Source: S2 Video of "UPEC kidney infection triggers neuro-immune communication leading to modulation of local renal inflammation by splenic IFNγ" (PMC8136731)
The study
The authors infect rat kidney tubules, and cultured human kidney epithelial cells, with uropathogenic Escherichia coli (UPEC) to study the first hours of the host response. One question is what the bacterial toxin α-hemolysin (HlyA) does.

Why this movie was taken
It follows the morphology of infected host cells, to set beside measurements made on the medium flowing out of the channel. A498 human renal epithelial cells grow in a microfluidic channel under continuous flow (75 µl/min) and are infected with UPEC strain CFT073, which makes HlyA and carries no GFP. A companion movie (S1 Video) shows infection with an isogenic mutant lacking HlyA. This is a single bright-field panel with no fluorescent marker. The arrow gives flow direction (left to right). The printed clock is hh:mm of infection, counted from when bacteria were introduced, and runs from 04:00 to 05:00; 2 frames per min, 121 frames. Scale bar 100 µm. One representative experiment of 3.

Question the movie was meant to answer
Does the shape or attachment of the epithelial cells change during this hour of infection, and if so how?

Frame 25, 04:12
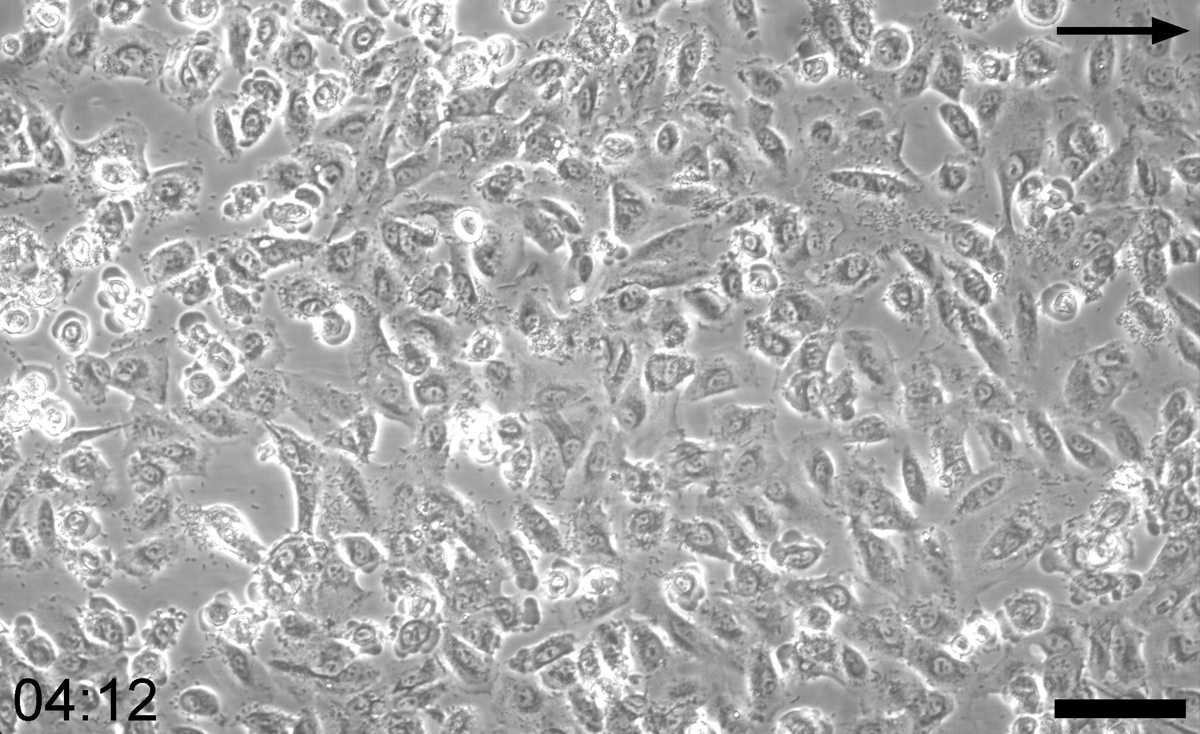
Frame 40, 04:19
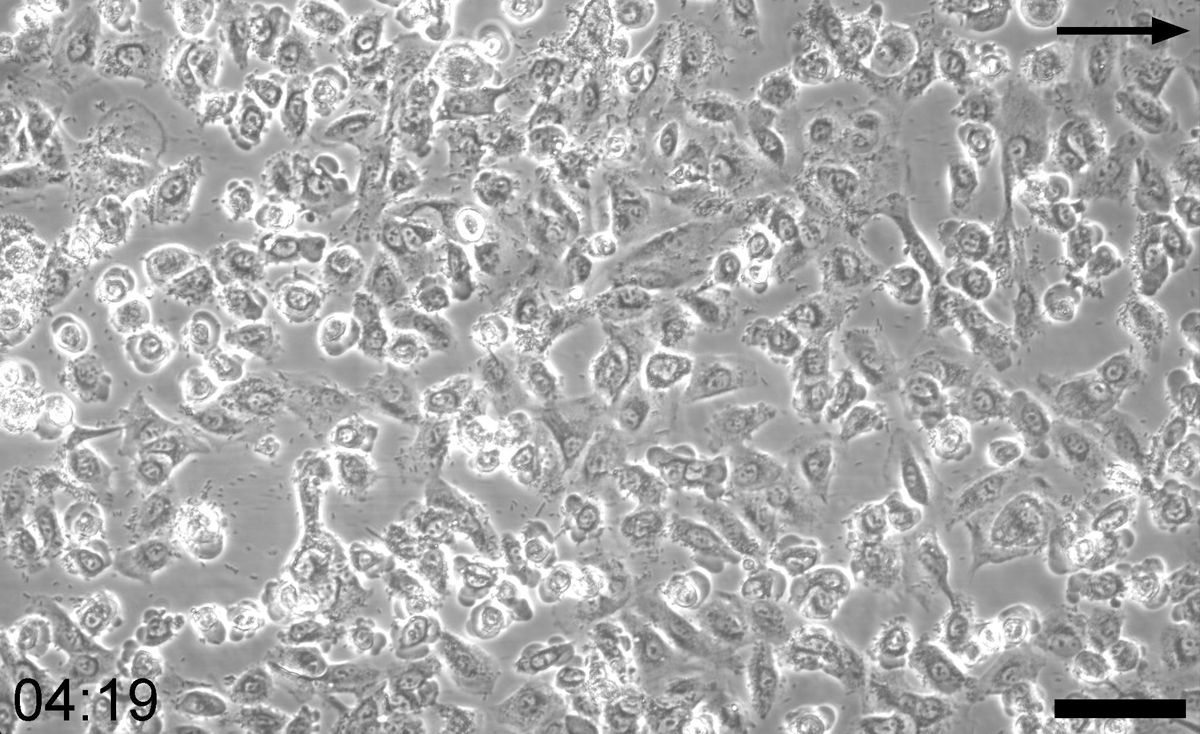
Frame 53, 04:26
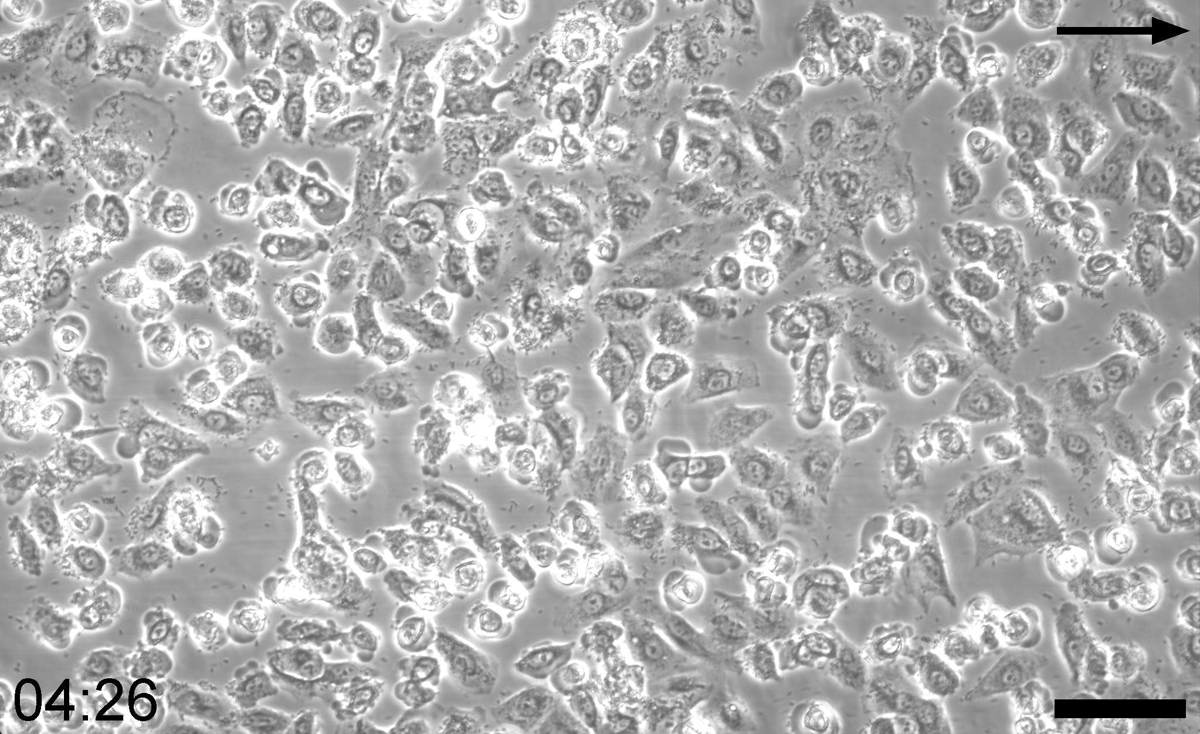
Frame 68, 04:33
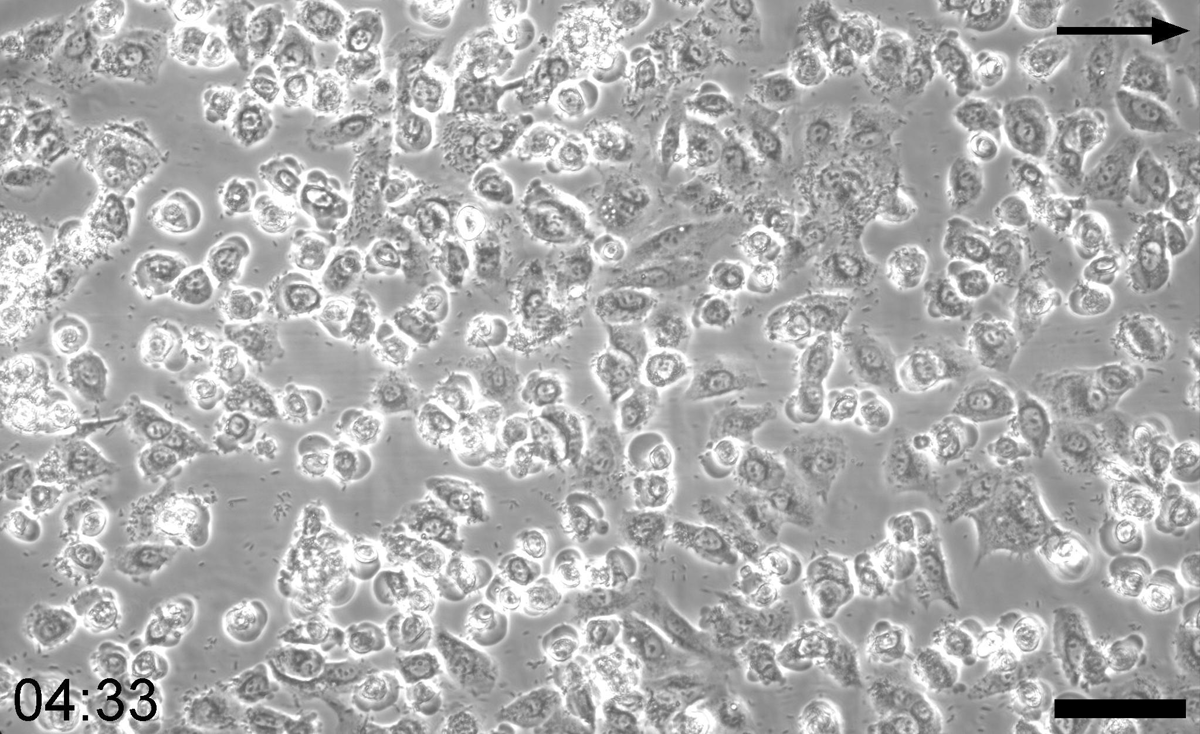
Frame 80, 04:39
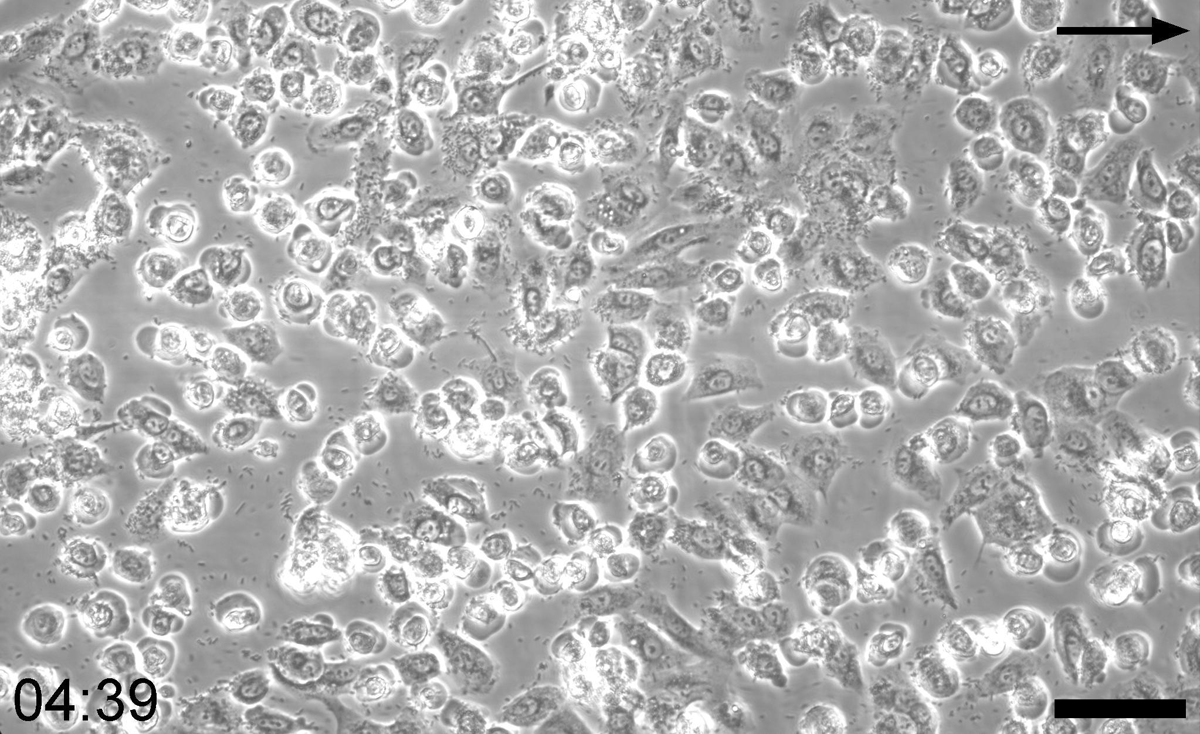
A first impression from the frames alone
One cell contracts, re-spreads over bared floor, contracts again and finally becomes a compact blebbing disc. Seen: it loses its skirt at about 04:11, regrows a lamella until about 04:27, withdraws it by 04:33, and is compact by 04:54-04:55. Known: lamella growth needs energy, actin assembly and new adhesion. Inference: the first injury was repaired or was a transient signal, followed by a second hit. This separates contraction from death and argues against an all-or-none pore effect.

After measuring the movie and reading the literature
Infected kidney cell snaps back, re-spreads, collapses again
In one film of kidney cells infected with toxin-producing E. coli, a large cell abruptly pulls in, spreads a new thin sheet over the bare floor for about 15 minutes, loses it again and ends as a compact blebbing disc; why it does so was not tested.

What caused this event could not be tested. The film has no dye, calcium, force or adhesion signal, the HlyA-negative film lasts six seconds, and no uninfected film was provided.

What is seen is clear. A broad A498 cell near the upstream upper edge, with bacteria on its surface, draws in its edges and then, between frames 23 and 24, loses its skirt; its hand-outlined footprint falls from about 5,850 to 2,560 square micrometres. Bacteria are pulled in with the membrane and the cell body stands up bright. Within a frame or two a thin sheet with a sharp dark front moves back over bare floor at 1.35-1.90 micrometres per minute in the three usable directions. Two of these slow by 14-18%. At its largest the footprint is about 70% of the original. The front stalls, one side peels, and the remainder is lost between frames 67 and 68. The cell then stays compact, with a large bleb by the last frame. Drift, focus and splicing do not explain this.

It is one full case. A second cell or sheet shows a smaller version, with loss at 24-26, regrowth by roughly 10 micrometres and loss at 67-68. Of four broad cells that I examined, two regrew and two did not. They were chosen by eye and the field was not counted, so no frequency follows.

The reader's interpretation is partly supported. In this cell the first collapse was not death, since building a lamella needs energy and actin (established knowledge). That the shape response is not all-or-none follows; that the pore effect is not all-or-none does not. Injury, repair and second hit remains possible (about 25%). I prefer loss of hold under tension, recoil and spreading into free space (about 50%), because regrowth starts without visible delay. That evidence is weak: a calcium pulse would look alike, and an excess of tiles changing at frames 24-25 would fit a shared signal.

The paper reports rounding and detachment with HlyA, and generally non-necrotic cells through 4 h; the passages I read do not mention re-spreading. S2 Fig, which shows this experiment, was not among the files. The nearest opened paper shows reversible actomyosin changes after perfringolysin O is washed out. What remains new is modest: re-spreading, then renewed collapse, while toxin-producing bacteria are still present, in one cell and perhaps a second.

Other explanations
1. Pore injury, membrane repair, second hit (the reader's inference): about 25%. For: perfringolysin O gives reversible, calcium- and myosin II-dependent actomyosin changes with blebbing (PMC6669444). Against: nothing here measures permeability or repair; regrowth starts with no visible delay, which is weak evidence only.
2. Transient calcium or ATP signal with contraction and no pore in that cell: about 13%. For: HlyA-dependent ATP release by 1-4 h (Fig 3B); excess of abrupt tiles at 24-25. Against: no excess at 23 (7 tiles, within the range of nearby frames) when this cell snaps, nor at 67.
3. Ordinary lamella cycling unrelated to toxin: about 7%. Cannot be excluded, as no control film is long enough. Against: the box's two largest changes are these losses, amid general rounding.
4. Passive unfolding or flow drag: about 3%. For: modest slowing in two tracks. Against: outward movement mostly across the left-to-right flow, over about 12 min, with a persistent dark edge.
5. Two cells, drift, focus or splice: about 2%.

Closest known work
Nearest: PMC6669444 (opened, passages). Same: sublytic pore-forming toxin, blebbing and actomyosin remodelling that reverses as membrane integrity returns. Differs: perfringolysin O, toxin washed out, recovery over hours in fixed samples. Left as new: one live cell (plus one smaller case) spreading again with toxin-producing bacteria still present, then failing again.
PMC3210454 (opened, passages): sublytic pneumolysin makes non-permeabilized astrocytes retract within 30 min; permeabilized cells did not reseal, which goes against repair in that system. No re-spreading in the passages read.
PMC8402498 (opened, passages): HlyA+ E. coli detaches Caco-2 cells; supernatant damage to the barrier called irreversible. No single-cell re-spreading in the passages read.
Not opened: PMC3705273, PMC3116868 (HlyA in erythrocytes), PMC6420883 (review). HlyA calcium oscillations in renal cells are a memory lead, not found by search.

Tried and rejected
Against or failed: texture map for counting re-spreaders cannot separate thin lamella from floor (medians 4.1 and 3.3), so there is no census. The -60 degree track failed before about frame 32; two of three good tracks slowed by 14-18%. The lower-left broad cell collapsed and did not regrow; the star-shaped right-hand cell showed no clear outward advance. Sparse views elsewhere gave one further case only, the second cell in a check. A shared splice or field-wide event at 67-68, when both cells lose their sheets, was tested and not found; at 24-25 there was an excess of abruptly changing tiles that I cannot explain.

